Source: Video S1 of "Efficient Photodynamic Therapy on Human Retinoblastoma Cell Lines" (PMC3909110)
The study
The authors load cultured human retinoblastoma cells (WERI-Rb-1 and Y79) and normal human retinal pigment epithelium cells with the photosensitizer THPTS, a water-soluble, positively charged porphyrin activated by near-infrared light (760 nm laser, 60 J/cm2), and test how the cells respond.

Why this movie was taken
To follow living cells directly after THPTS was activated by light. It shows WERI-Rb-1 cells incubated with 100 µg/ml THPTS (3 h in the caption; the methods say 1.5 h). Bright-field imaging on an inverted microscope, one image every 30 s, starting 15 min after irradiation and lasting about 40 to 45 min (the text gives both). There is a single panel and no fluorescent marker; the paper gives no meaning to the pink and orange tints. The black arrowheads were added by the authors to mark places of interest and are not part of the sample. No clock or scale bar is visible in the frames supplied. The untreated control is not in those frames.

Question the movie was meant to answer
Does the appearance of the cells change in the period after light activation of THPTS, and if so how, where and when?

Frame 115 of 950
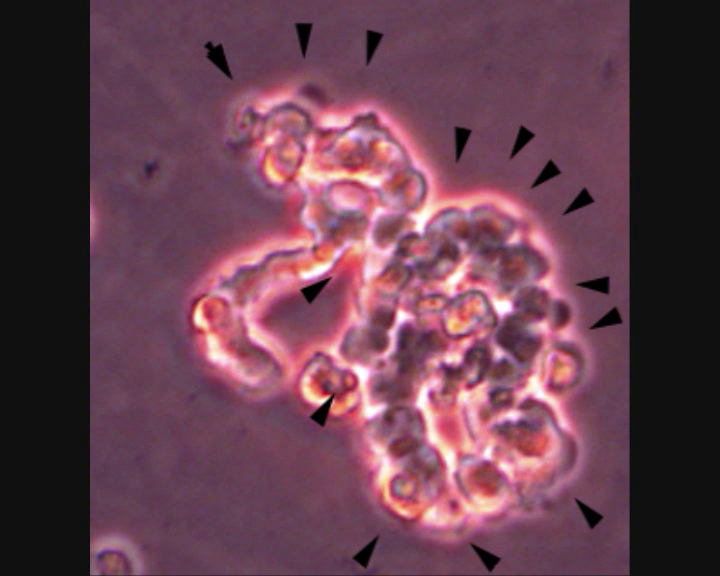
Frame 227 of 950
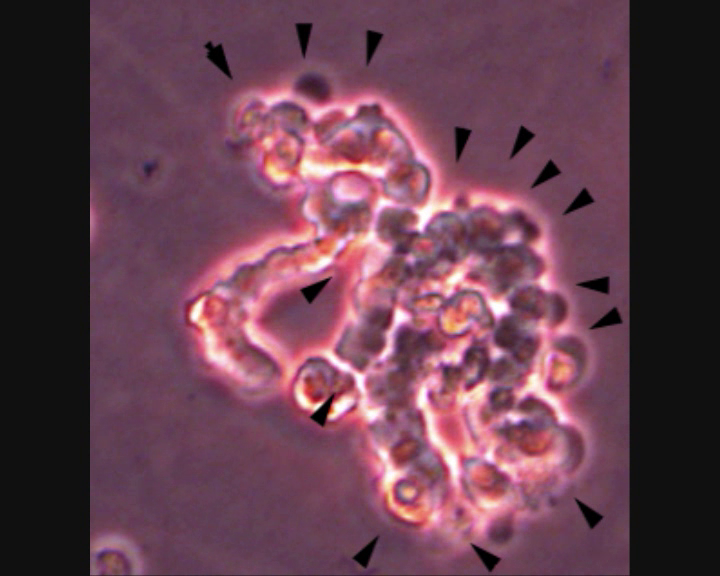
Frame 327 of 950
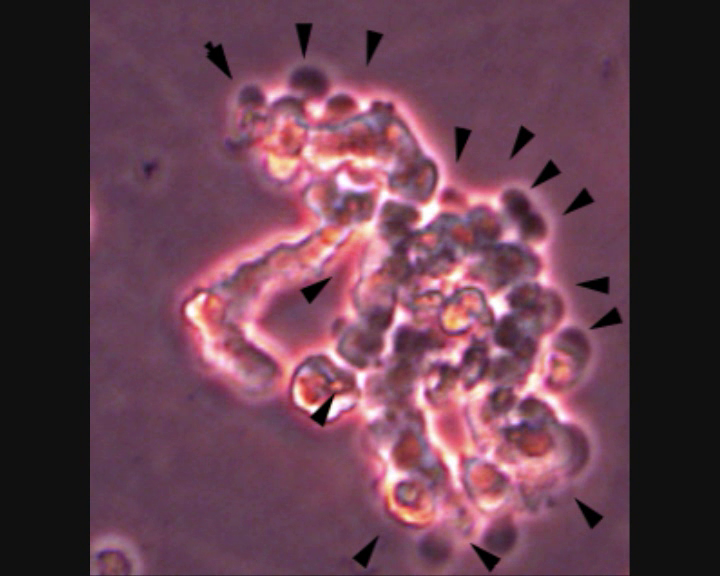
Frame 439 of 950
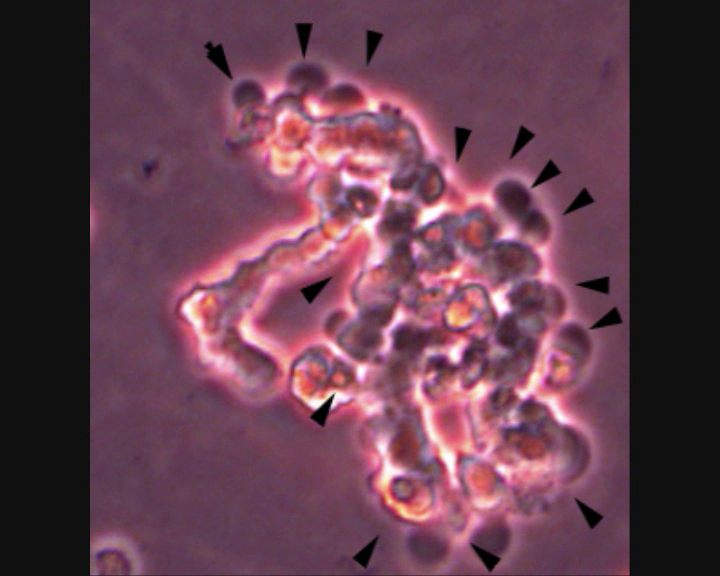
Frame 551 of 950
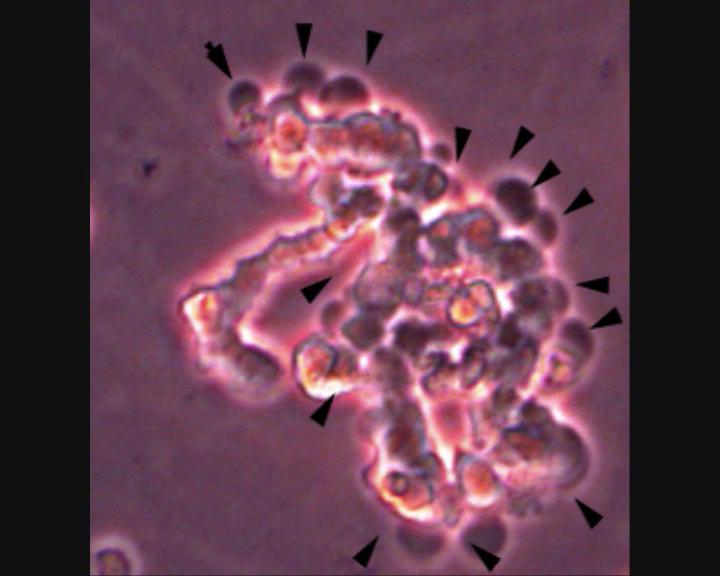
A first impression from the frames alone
Large blebs inflate over minutes, then stop at a stable size without retracting or bursting. Seen: the neck-tip bleb appears by about frame 98, grows to about frame 327 and is still present at similar size at 851. Many others follow the same course. Established knowledge: ordinary blebs retract in a minute or two as actomyosin reassembles under them. Inference: cortical repair or contractility has failed, yet something still limits size. Candidates are balance between pressure and membrane tension, exhausted membrane reserve, or lipids and proteins stiffened by photo-oxidation. The arrest needs explaining as much as the growth does.

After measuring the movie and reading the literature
Light-damaged tumour cells grow long-lasting surface blebs
In one clump of retinoblastoma cells after light activation of a porphyrin drug, six of six measurable surface blebs grew slowly and then slowed; three of the six showed no further detectable growth, one kept growing slightly, one was unclear and one shrank.

What cannot be tested comes first. There is one movie of one treated aggregate, with no light-only or untreated movie and no marker for actin, pressure or leakage. Cause and mechanism are therefore untested.

The blebs themselves are real. The file holds 70 exposures, 34.5 min, then a frozen image. Smooth dark domes rise from the edge while the background stays steady.

I could follow the outer edge of six blebs. All six grew over minutes and then slowed, and all six remained at the end. Three of six (neck tip, neck and flank) showed no detectable outward movement after 25 min. One of six still advanced, at twice the drift of a reference cell. One could not be decided, because its advance barely exceeds that drift. One shrank, its dark area falling by more than half, although a pale neighbour overlaps it. A seventh, outside the count, faded to a pale outline. So 'inflate, then stop at a stable size without retracting' describes three of six, not 'many'. Even there the result is for the outer edge: circle fits of two of these three suggest radius still creeping up.

No repeated retraction cycles were seen at 30 s sampling. Normal blebs expand in 10-30 s and retract in 1-2 min, so these domes are not ordinary cycling blebs.

The best explanation is blebbing by photo-damaged cells that do not rebuild a contractile cortex and may be leaky. It is inferred. It fits the nearest opened work, in which cationic porphyrins plus light produce blebs within the first hour that last one to two days in cells that admit trypan blue. A pressure-tension balance may contribute. Against it, some donor cells do not darken overall, one bleb recedes, and the authors cite gene and nuclear evidence for apoptosis.

The source paper prints this aggregate at start and end with an untreated inset (Figure 7) and shows early blebs in Figure 8I. The passages read contain no kinetics.

One lead remains. In one of six blebs, growth ended within an exposure or two of a sudden local darkening of the presumed parent cell. The other five show no such match, so it is a single coincidence until tested with an entry dye.

What is new is small: per-bleb growth curves for six blebs of a known response.

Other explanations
1. Pressure/membrane-tension balance or exhausted membrane reserve sets final size. For: 3 of 6 apices flatten; a model gives such a steady state. Against: E still advances, and the model acts over 10-20 s. Not tested here. About 35% as the main reason for slowing; compatible with the best explanation.

2. No true arrest, only radius growing as the cube root of volume. For: A fits constant inflow almost as well (rms 0.39 px) as saturation (0.35); F does not discriminate (1.23 versus 1.21); neither does B's circle fit (1.25 versus 1.25); late circle radii rise in A, B and C. Against: C's fit favours saturation (0.53 versus 1.06) and the apices of B and C are flat. About 35% for A and E, 15% for B, C and F.

3. Photo-oxidised, stiffened membrane: nothing here tests it. About 10%.

4. Apoptotic blebbing (the authors). For: their gene and nuclear data. Against as sole cause: these are slow domes, while classic apoptotic blebs are dynamic (established knowledge). About 25%, possibly mixed.

5. Focus, drift or display artefact. Below 3% for growth; plausible for A's late apex advance, J's fading and part of D's shrinkage.

6. Hidden cycles faster than 30 s: aliasing should scatter the apex, but step scatter after 25 min is 0.3-0.8 px in A-E and 1.05 in F. Below 5%; faster imaging is still needed.

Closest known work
Nearest: PMC9921399 (opened, passages). Same: cationic porphyrins plus light; blebs appear mainly in the first hour, their proportion then hardly rises, they persist at 24 and 48 h, and cells 'freeze' swollen. Differs: other cells and porphyrins, snapshots, necrotic reading with trypan blue. Left as new here: only per-bleb growth curves at 30 s for six blebs, with their unequal late behaviour.

PMC4632591 (opened, passages): normal timing of expansion and retraction; a model in which retraction can fail.
PMC5709380 (opened, passages): model steady-state bleb size from pressure and tension; fast blebs.
PMC8293990 (opened, passages): osmotic swelling and blebbing in pyroptotic astrocytes.
PMC3513597 (abstract only): swelling and blebbing in oncosis.
PMC3909110 (source, opened).

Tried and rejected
- Circle fits failed for I and E and were unreliable for B, F, G and H, so apex kymographs carry the counts.
- Fixed kymograph lines missed G-K, which move sideways; they are not in the count.
- Synchronised steps: the largest local steps cluster at 11-11.5 min with a 0.45 px shift, which suggested an aggregate-wide jolt. The random-region test did not support that: fewer than 4% of 227 regions step then. I now call it a set of local jumps of unknown cause.
- Donor-step rule for growth arrest: 1 of 6, rejected as a general rule.
- Final size against cell size: not testable, cell outlines are not separable.
- Frames after 849 are identical holds and were excluded.

